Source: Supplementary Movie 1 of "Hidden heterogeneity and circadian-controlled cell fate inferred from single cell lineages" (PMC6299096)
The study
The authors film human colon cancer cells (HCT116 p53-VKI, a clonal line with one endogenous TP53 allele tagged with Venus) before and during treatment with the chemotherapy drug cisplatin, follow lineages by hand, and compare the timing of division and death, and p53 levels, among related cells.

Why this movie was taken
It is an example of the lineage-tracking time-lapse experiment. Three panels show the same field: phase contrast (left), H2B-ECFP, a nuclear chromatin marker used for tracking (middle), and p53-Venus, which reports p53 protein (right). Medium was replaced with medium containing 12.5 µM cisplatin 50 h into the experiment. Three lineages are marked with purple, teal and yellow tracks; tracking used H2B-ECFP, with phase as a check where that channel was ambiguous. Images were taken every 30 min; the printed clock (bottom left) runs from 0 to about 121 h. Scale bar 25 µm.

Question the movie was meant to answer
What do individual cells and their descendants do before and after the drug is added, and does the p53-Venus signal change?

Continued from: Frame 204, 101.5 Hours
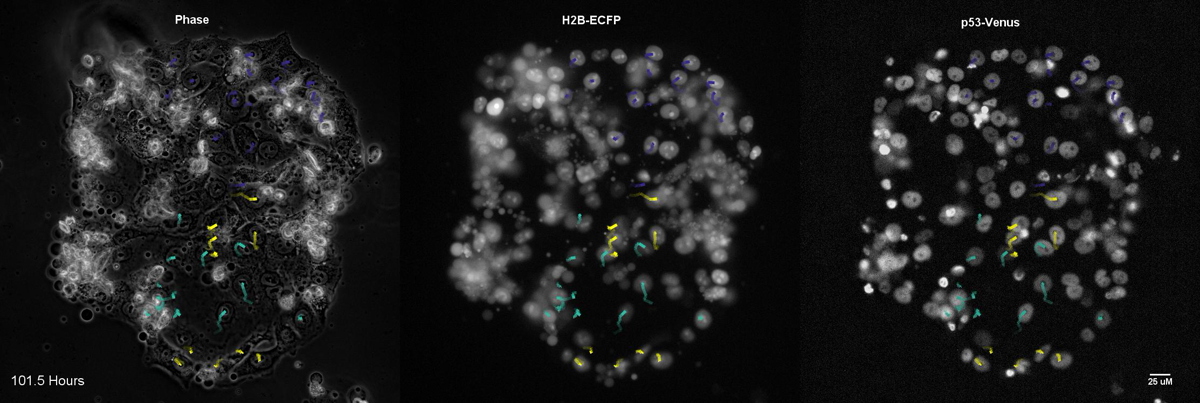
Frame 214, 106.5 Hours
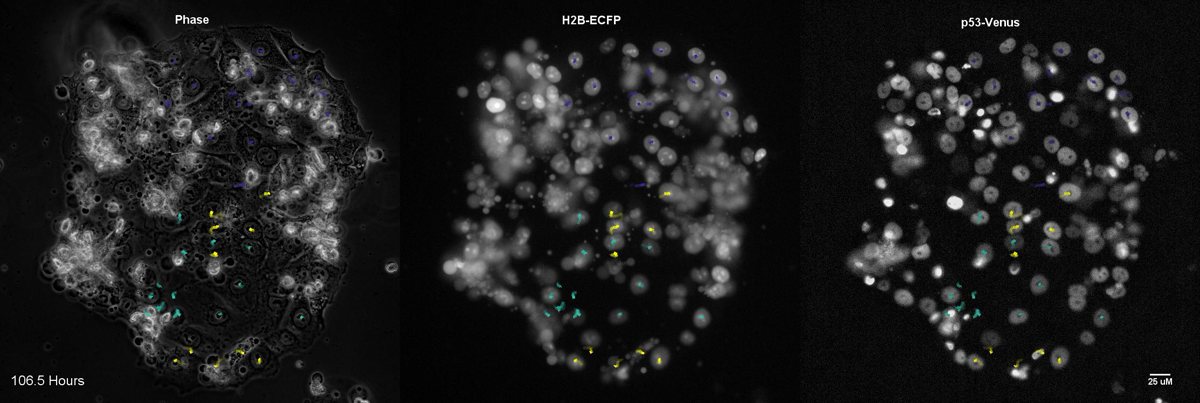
Cisplatin-damaged cells keep dying singly while the surviving tracked cells stay blocked and now seem to crawl less. The second marginal daughter of a late yellow division narrows at 101.5-102.5 h and breaks into H2B granules by about 103.5 h while its p53-Venus concentrates. Three of the four daughters from the late yellow divisions have now died, and six yellow cells remain.

Near the place where the upper teal cell died, an intact interior nucleus contracts and turns intensely p53-Venus-bright from about 103 h, and its chromatin becomes granular by 105-106 h. It is probably apoptosis, with shrinkage concentrating p53 that was already stabilised. Just above the uppermost yellow cell, a compact H2B-bright nucleus breaks into a speckled cluster by about 105 h, a course of only a few hours.

No tracked cell divides. The top cell of the central yellow group moves outward and doubles back, and one teal cell crawls toward that group, but by 106.5 h most yellow and teal tracks have shortened to about half their 100-102 h length. Motility is probably waning, perhaps through cumulative damage, though a brief pause could look alike. Intact nuclei keep p53 raised, 56 h into treatment.

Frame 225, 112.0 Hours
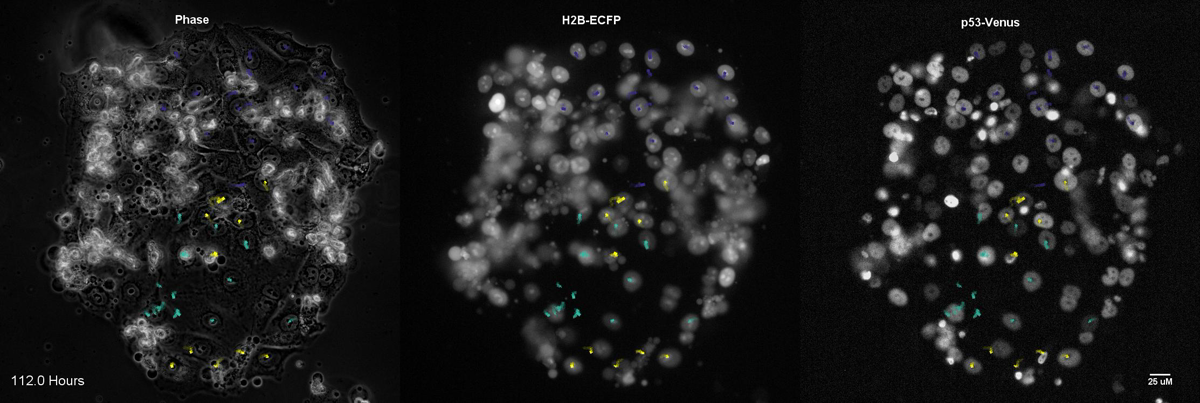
Cisplatin-damaged survivors remain blocked in the cycle but are crawling again, so the shortened tracks at 106.5 h were more likely a pause than lasting loss of motility. Several central yellow cells and a neighbouring teal cell move 15-20 µm toward the purple side between about 107.5 and 111 h; the uppermost of this group curves round, and the tracks shorten again by 112 h. Their similar timing suggests neighbours still pull on one another or respond to space left by dying cells.

A lower teal cell gains a compact, phase-bright, p53-Venus-bright body against its nucleus by 106.5-108 h, and the two then move together. The teal nucleus stays large and whole beneath it, so this is probably a dead neighbour stuck to, or engulfed by, a living cell. The motionless yellow and upper teal tracks mark cells that died earlier, and other debris has drifted onto them.

Debris beside the uppermost yellow cell opens into a ring, probably as dead cells loosen. No tracked cell divides or clearly dies in this interval, and intact nuclei keep p53 raised at 62 h of treatment.

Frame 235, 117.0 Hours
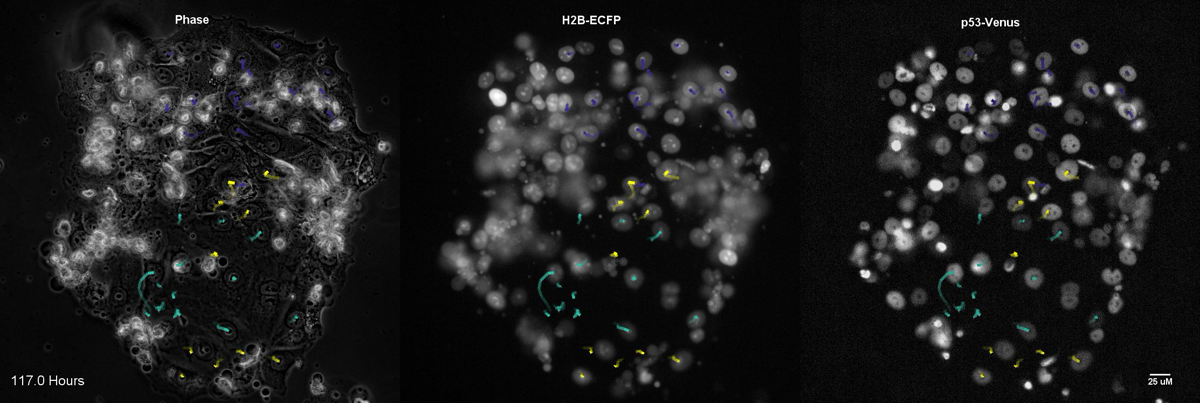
Cisplatin-damaged survivors still crawl 67 h into treatment and still do not divide, so the cycle block and the motility continue to separate. One lower teal cell shows this best: from about 114 h it travels up and around a curved path of roughly 60 µm by 117 h, near 20 µm per hour, with a whole, p53-Venus-positive nucleus at the head of its track throughout. It crosses ground where several of its relatives had died, so it is a living cell moving through vacated space.

Two central yellow cells move about 15 µm toward the purple side, mostly after 113 h, continuing their earlier direction, while two purple cells shift the opposite way around the same debris. The uppermost yellow cell goes out and then doubles back. Spread cells and long processes now span the interior, probably because survivors flatten into space left by the dead.

Beside the uppermost yellow cell, an already elongated p53-Venus-bright body is drawn into a narrow sliver by about 115 h, perhaps a dead cell pulled by neighbours. An intense interior body fades from view by 117 h, probably through lysis or detachment. Intact nuclei keep p53 raised.

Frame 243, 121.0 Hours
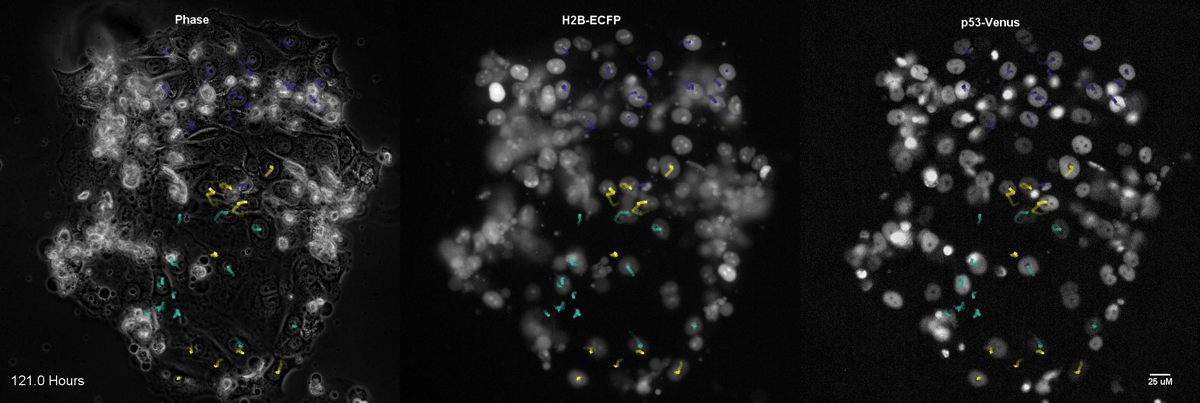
Cisplatin-damaged survivors end the movie alive, motile and still blocked in the cycle, 71 h after the drug. Twelve purple, about seven teal and six yellow cells keep intact nuclei, while four purple, about eight teal and four yellow have died; no tracked cell has divided since 68.5 h. One purple cell crawls roughly 40 µm toward the margin, fastest before about 119 h, with an intact, p53-Venus-positive nucleus. A teal cell moves toward the lower yellow cells, and central yellow cells loop and double back around a compact dying body. The teal cell that swept upward earlier slows, its nucleus still whole.

Death is still under way: an interior nucleus, smooth at 117 h, becomes lobed by 120.5 h, and a compact p53-Venus-bright body nearby turns ragged, probably late apoptosis.

Most intact nuclei keep p53 well above the pre-drug baseline. Overall, inherited cycling gave way to delay, two late divisions and scattered death in every lineage, probably reflecting unresolved crosslinks; whether survivors are permanently arrested remains unknown.

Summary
HCT116 cells grow as a joined epithelial sheet while p53 is made and continuously destroyed, so p53-Venus starts barely above background. Before drug, the teal, purple and yellow lineages divide in a stable order, roughly every 14-17 h, and the colony grows from about two dozen cells to over 100 by 46.5 h. Cisplatin, added at 50 h, crosslinks DNA, and the resulting checkpoint signalling is known to stabilise p53. Teal and purple still divide once, by about 53.5 and 55 h, while yellow stalls. Typical nuclear p53-Venus roughly doubles by 59.5 h and levels off near five times baseline from about 80 h. Two yellow cells divide late, at 68.5 h, and no tracked cell divides after that. Tracked deaths begin at 68.5 h in teal, at 78.5 h in purple and at about 82 h in yellow, each by chromatin condensation and usually fragmentation. At 121 h about 25 of some 41 tracked cells remain intact, p53-positive and motile. Unresolved damage probably sustains their block.

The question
The movie answers the p53 part clearly: most nuclei are dim at 0 h, modestly brighter at 59.5 h, and strongly but unevenly bright from about 80 to 121 h. It also answers much of the fate part. Each founder divides repeatedly before drug, with relatives roughly in step; afterwards teal and purple divide once more, two yellow cells divide late, and the rest stall. About eight of fifteen teal, four of sixteen purple and four of ten yellow cells then die between 68 and 104 h; one teal death is inferred because debris hides the nucleus. Three lineages in one field, without an untreated control, cannot establish whether relatives share fates beyond chance, whether p53 decides them, or whether arrest is permanent.

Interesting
1. Surviving nuclei enlarge, from a median area near 165 µm² at 59.5 h to about 240-265 µm² at 112-121 h. They may keep growing or replicating DNA without dividing, or simply flatten into vacated space. In other HCT116 cultures, prolonged cisplatin leaves cells arrested with doubled DNA in a p53- and p21-dependent state [PMC3613405]. I'm confident of the enlargement, not its cause. Measure nuclear volume and DNA content, with a FUCCI reporter.

2. p53-Venus rises almost equally at margin and interior by 59.5 h, but by 67-73 h marginal nuclei are about 1.8 times brighter, while H2B differs by only about 10-20%. The early debris masses also lie along the flanks. Crowding, drug access or kinship could all produce this. I'm moderately sure of the pattern. Map p53, platinum adducts and death against position, using micropatterned colonies and unrelated mixed clones.

3. Cells near the end of their cycle at drug addition divide on time, while the younger yellow cells are delayed. Three of the four daughters from the late yellow divisions die, against one of the six yellow cells that never divided in drug, and one untracked cell that divides abnormally at 85 h dies within hours. Dividing with damage may be more dangerous than staying blocked, but the numbers are tiny. Treat synchronised cells, with and without p53 or p21, and follow daughters of late divisions.

